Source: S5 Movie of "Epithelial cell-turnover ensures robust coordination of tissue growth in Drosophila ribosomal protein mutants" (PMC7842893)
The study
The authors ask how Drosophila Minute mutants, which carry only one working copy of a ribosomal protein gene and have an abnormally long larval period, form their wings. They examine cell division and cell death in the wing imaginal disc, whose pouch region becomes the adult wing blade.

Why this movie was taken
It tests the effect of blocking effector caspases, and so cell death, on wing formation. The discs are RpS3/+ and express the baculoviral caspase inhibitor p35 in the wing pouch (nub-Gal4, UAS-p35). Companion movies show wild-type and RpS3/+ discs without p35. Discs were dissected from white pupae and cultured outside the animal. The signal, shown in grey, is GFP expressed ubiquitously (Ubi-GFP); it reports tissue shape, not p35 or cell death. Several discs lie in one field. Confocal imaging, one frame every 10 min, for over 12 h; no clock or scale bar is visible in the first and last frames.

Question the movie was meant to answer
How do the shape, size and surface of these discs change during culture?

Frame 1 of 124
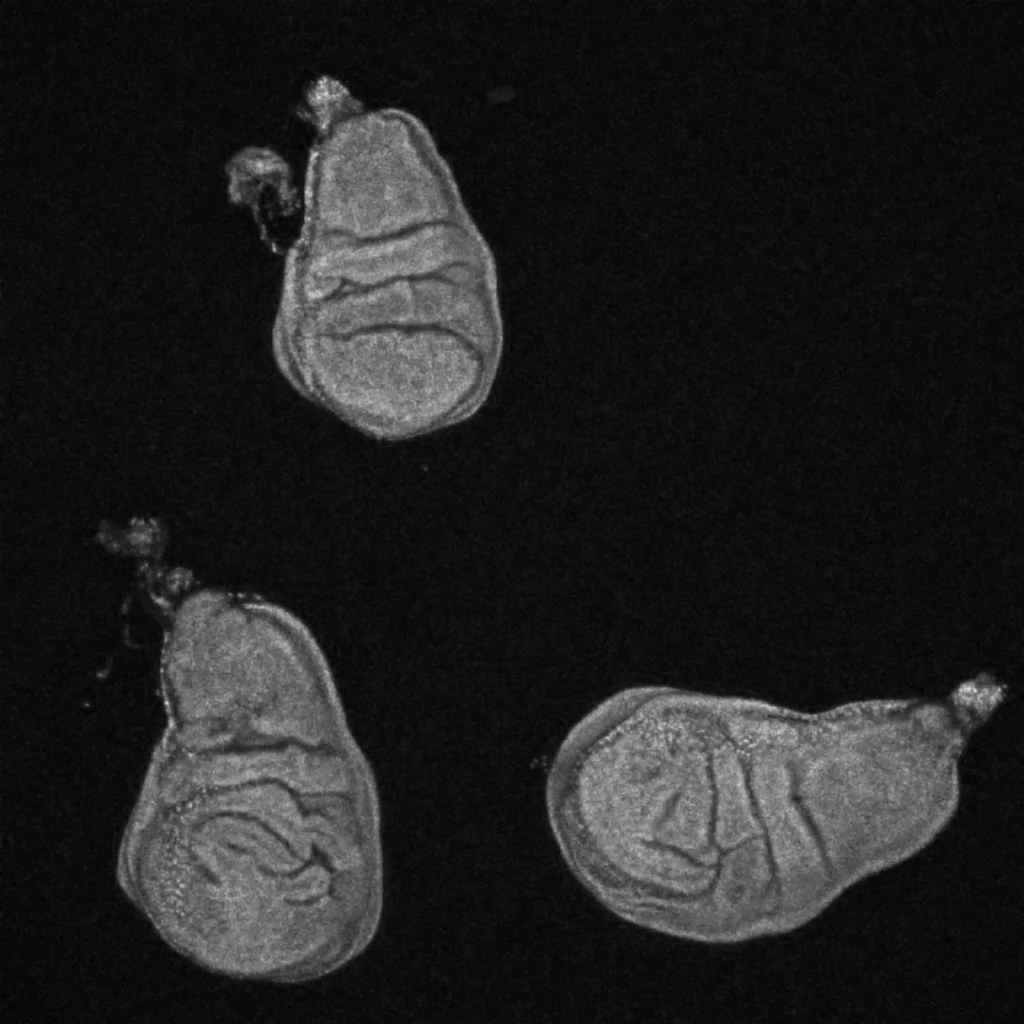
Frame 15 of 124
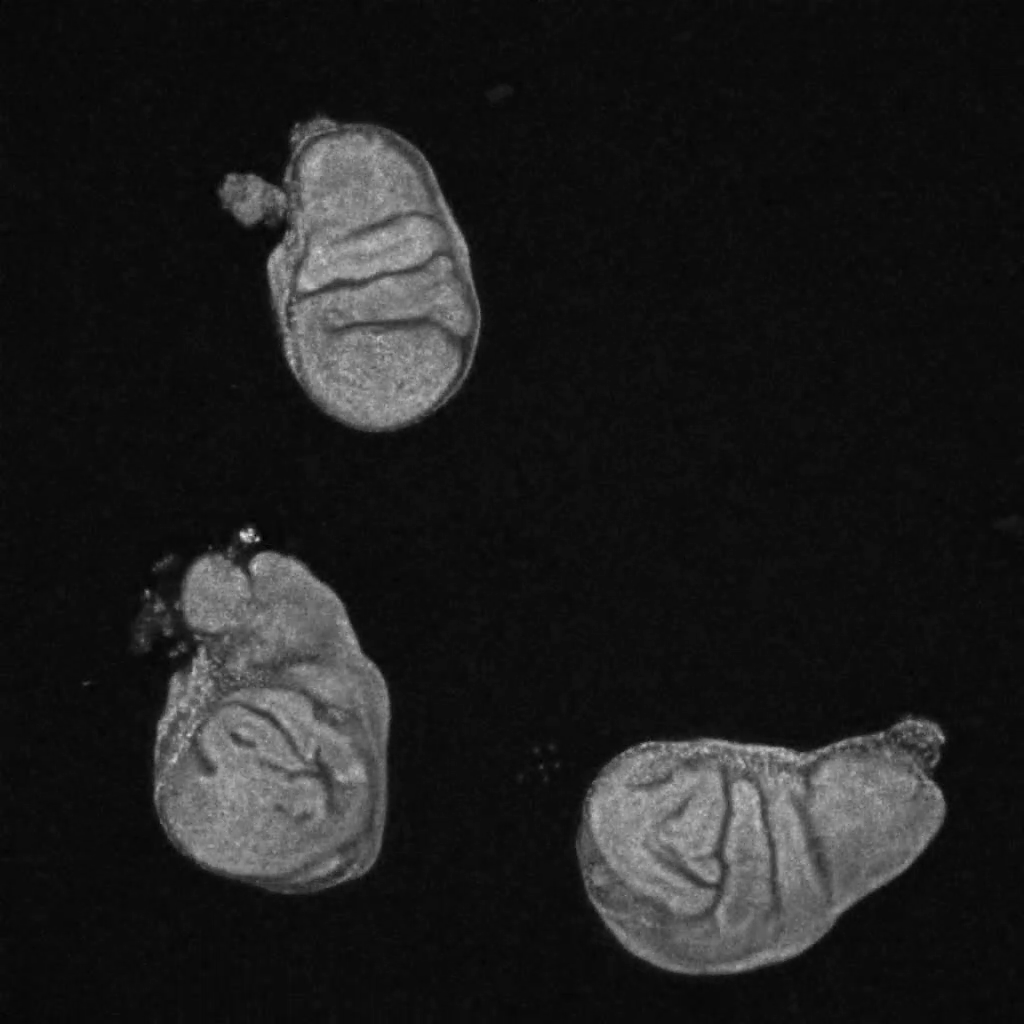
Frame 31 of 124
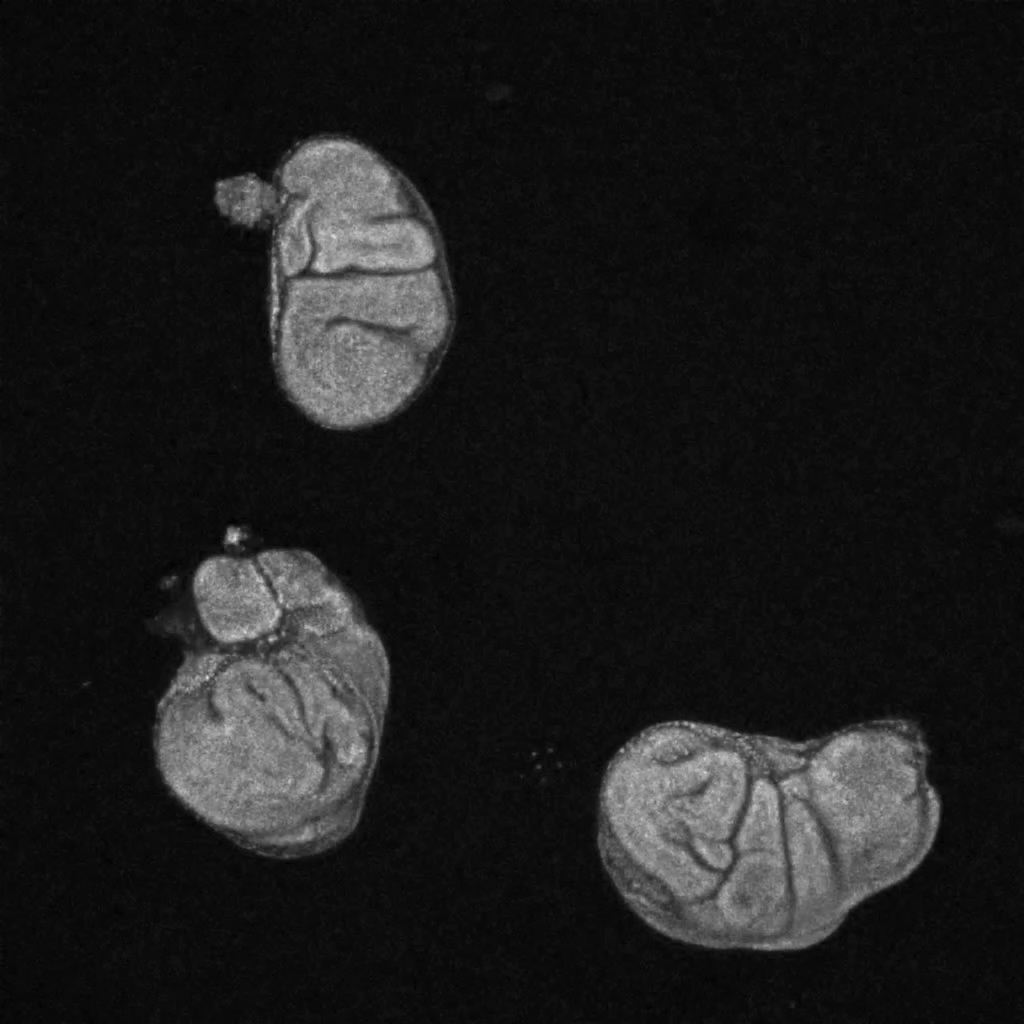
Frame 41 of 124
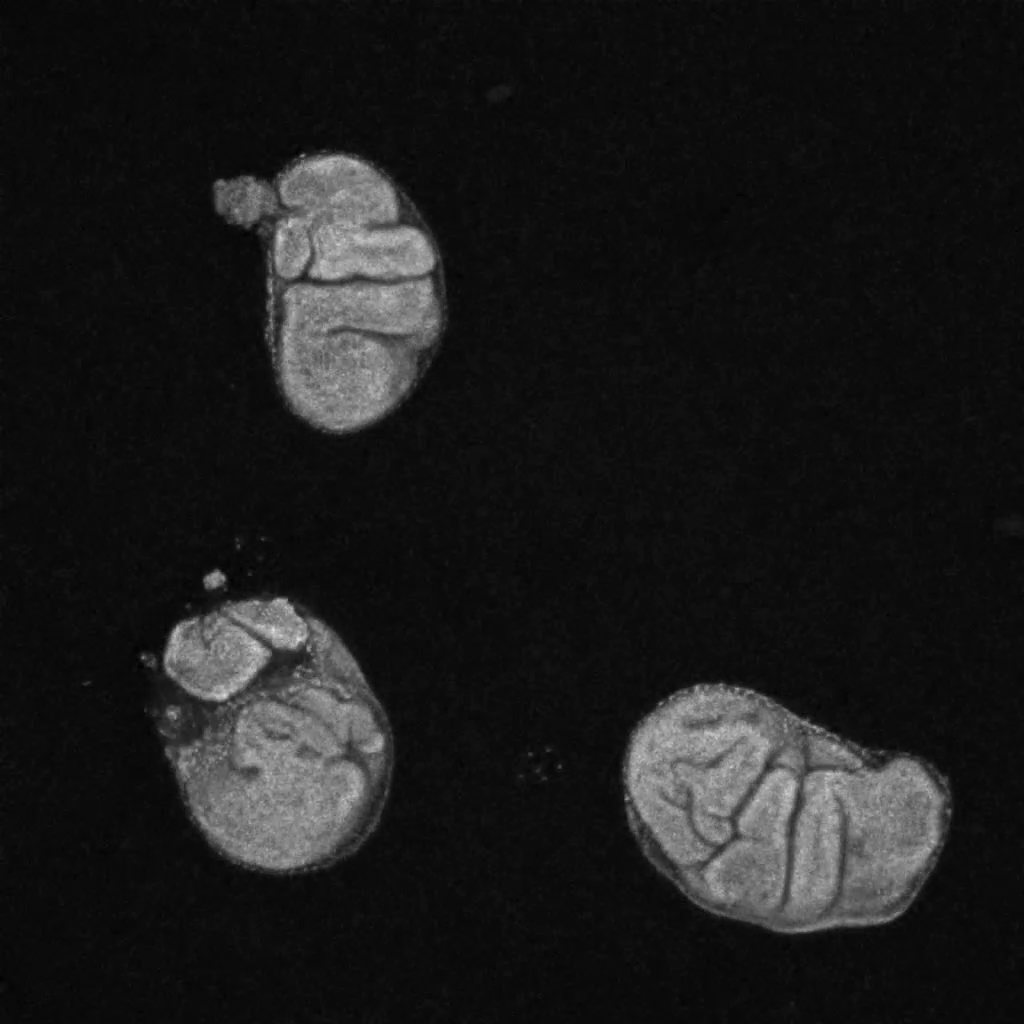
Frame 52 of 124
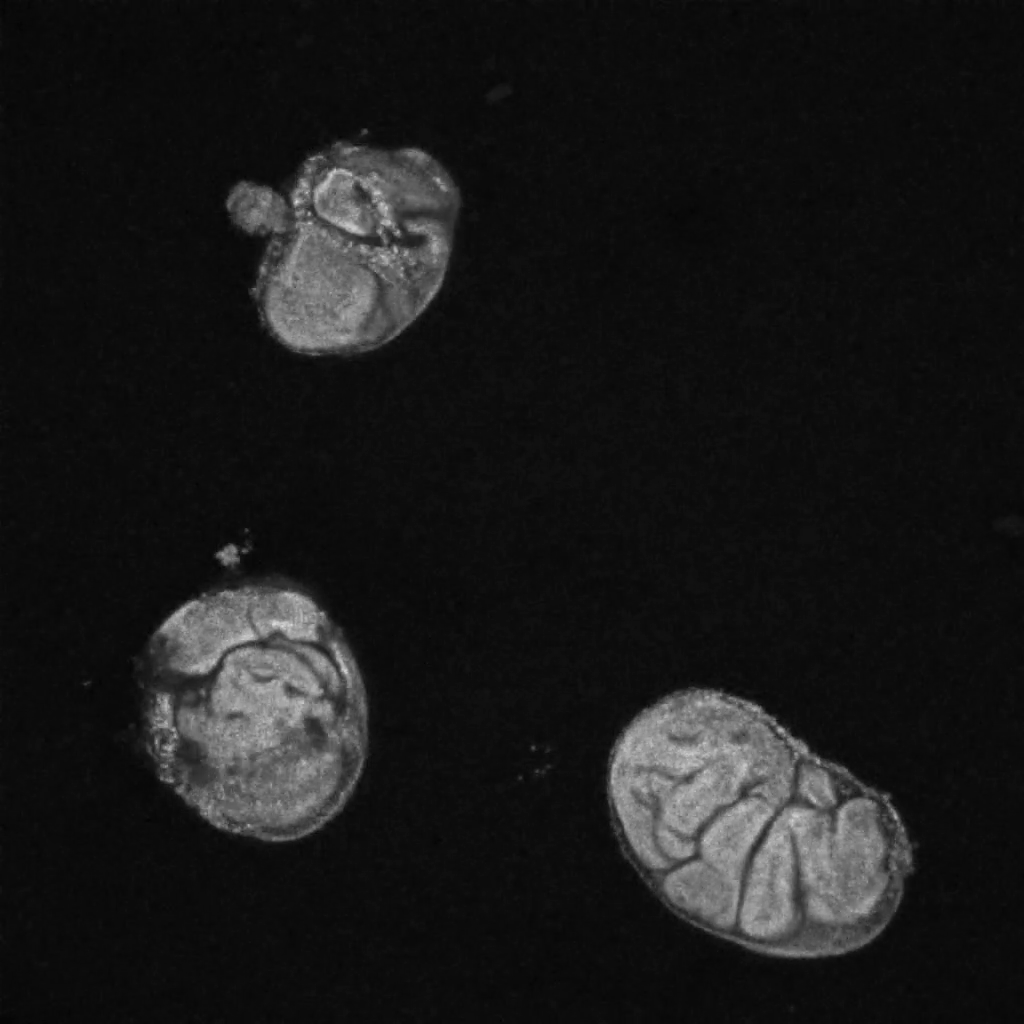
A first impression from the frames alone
Extra pouch creases exist before eversion and foreshadow the final wrinkling, with a strong difference between discs. Frames: two pouches carry irregular extra folds at frame 1, stay folded through contraction and release, and end broad and pleated. The third pouch starts smooth and ends as a narrower, smoother extension. Established: p35 blocks effector caspases but not upstream Dronc, so stalled cells can persist and send growth signals. Inference: with death blocked in RpS3/+, the larval pouch may already hold excess or uneven tissue, so the wing defect would be inherited from larval growth and not made during eversion. The spread between discs of one genotype could reflect how many cells would have died in each.

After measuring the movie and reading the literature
Wing creases appear before the wing unfolds
In one film of growth-impaired fly wing tissue with cell death blocked, the two of three discs that were larger and extra-creased before unfolding ended as the most pleated wings, which fits the overgrowth the authors already reported but is too few discs to show that creases predict the outcome.

Three discs in one movie cannot establish prediction, and the needed controls (p35 in wild type, p35 early or late, growth reporters) were not filmed. Within that limit the first reader's description holds.

Before eversion, two of three RpS3/+ p35 pouches carry several branching folds. The third, like three of three RpS3/+ pouches without p35, has one long fold; neither wild-type disc shows extra folds. Crease length scaled to pouch size is 3.3 and 2.8 in the creased discs, 1.2 in the third and 1.6-1.8 in RpS3/+, and the creased discs stay above all RpS3/+ discs in 12 of 12 settings. Per unit area the gap is much smaller and the ranges overlap, because the creased discs are also a third larger than the smooth one. Creasing and size cannot be separated here. The folds last for hours, and in the isolated right disc the pouch comes out folded, so focus is a poor explanation.

At the end the same two wings are densely pleated (8.9 and 8.4, against 0.9-2.9 in RpS3/+ and 3.4 in a wild-type wing). The third scores 5.2, but only 2.4-3.3 once a clump at its base is left out, no rougher than controls, although its tip is blunt by eye. The ranking from first to last therefore agrees in all three discs, as the reader said.

The likeliest biology is that caspase-blocked Minute pouches overgrow in the larva, buckle in the disc and unfold into too much tissue. What is seen is early buckling and size. That undead cells cause it, or that discs differ by how many cells would have died, is untested, since the GFP reports neither.

The source paper holds the core. It reports disc overgrowth under p35 (S2C), names undead cells, and says the pouch overgrew and so failed to appose its surfaces. S2H Fig uses this movie's right disc, creased in its first panel, and S2I plots the spread of outcomes. It does not remark on early creases or link them to outcome disc by disc. Folded larval discs worsened by p35, with refolded adult wings, are known for pseudouridine synthase loss (PMC4385944).

So the finding is real but mostly an unremarked detail of a reported result. A by-product: times printed in S2G-H look about three-fold shorter than the movies' own timing. The deciding test is to score pouch size, creases and final shape in many individual discs, with p35 on early or late.

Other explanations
1. Focus, angle or contrast makes the creases: about 5%. Against: same field and time, persistence for tens of frames, brightness equal to S4. It does weaken the wild-type comparison, and viewing angle affects final blade width (S4 left wing is seen face-on).
2. Sex, age or stage differences make some discs larger and more folded: about 20% as a contributor. Against: 3 of 3 RpS3/+ discs are uncreased and narrow in size (53.9-59.4k px). For: sex and age are not recorded; the creased discs are the large ones.
3. Pleating made at eversion (failed opening, crowding, culture), initial creases incidental: about 20%. For: MyoVI loss gives a wrong wing from a normal initial pouch (PMC11637009); S5 top and left discs come to touch; about 8% of RpS3/+ wings were severe without p35 (S2I Fig). Against: the right disc is isolated and brings its folds out with the pouch; the touching, smooth top disc is the least pleated.
4. Discs differ in p35 level or in how many cells would have died (first reader): cannot tell. RpS3/+ pouches range roughly 200-520 dying cells (Fig 1P/2I), which leaves room for it.

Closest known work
Nearest, PMC4385944 (opened, passages): pseudouridine synthase knockdown gives wrinkled, folded larval wing discs, made worse by p35, harmless in wild type; rare p35 adult escapers have 'epithelial refolding' as in hyperplastic overgrowth. Same: caspase-blocked overgrowth, folded larval disc, refolded wing. Differs: other gene, no live eversion, no disc-by-disc comparison.
PMC7842893 (source, opened): overgrown p35 Minute disc, undead cells, graded pupal defects.
PMC11637009 (opened, passages): normal eversion; MyoVI knockdown gives abnormal final shape from normal initial shape, so eversion itself can fail. No overgrowth.
PMC5126554 (abstract only): omb larval A/P fold and adult cleft, so a larval fold preceding a wing defect is known.
PMC6838681 (abstract only): differential growth positions disc folds.
PMC12159887 (opened, passages): follow-up on Minute turnover; passages found have nothing on folds or eversion.
Left as new: only the within-disc correspondence of early creases and final pleating, in 3 discs.

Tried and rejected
Whole-disc crease count: includes hinge folds and margin, noisy at frame 1; replaced by a pouch-side region over seven frames, then varied over 12 settings. The detector finds the one visible fold in 3 of 3 RpS3/+ discs but misses the faint wild-type fold.
My earlier reading that the smooth top disc also ends measurably more pleated than controls: withdrawn. Its 5.18 came largely from a bright clump at the base; without it the score is 2.4-3.3, within the control range. Its blunt end is seen by eye only.
Top disc not being a wing disc: thought unlikely, same three long folds and size as RpS3/+ discs.
Fold-by-fold tracking through release: not attempted; discs rotate and leave the focal plane around frames 50-66.

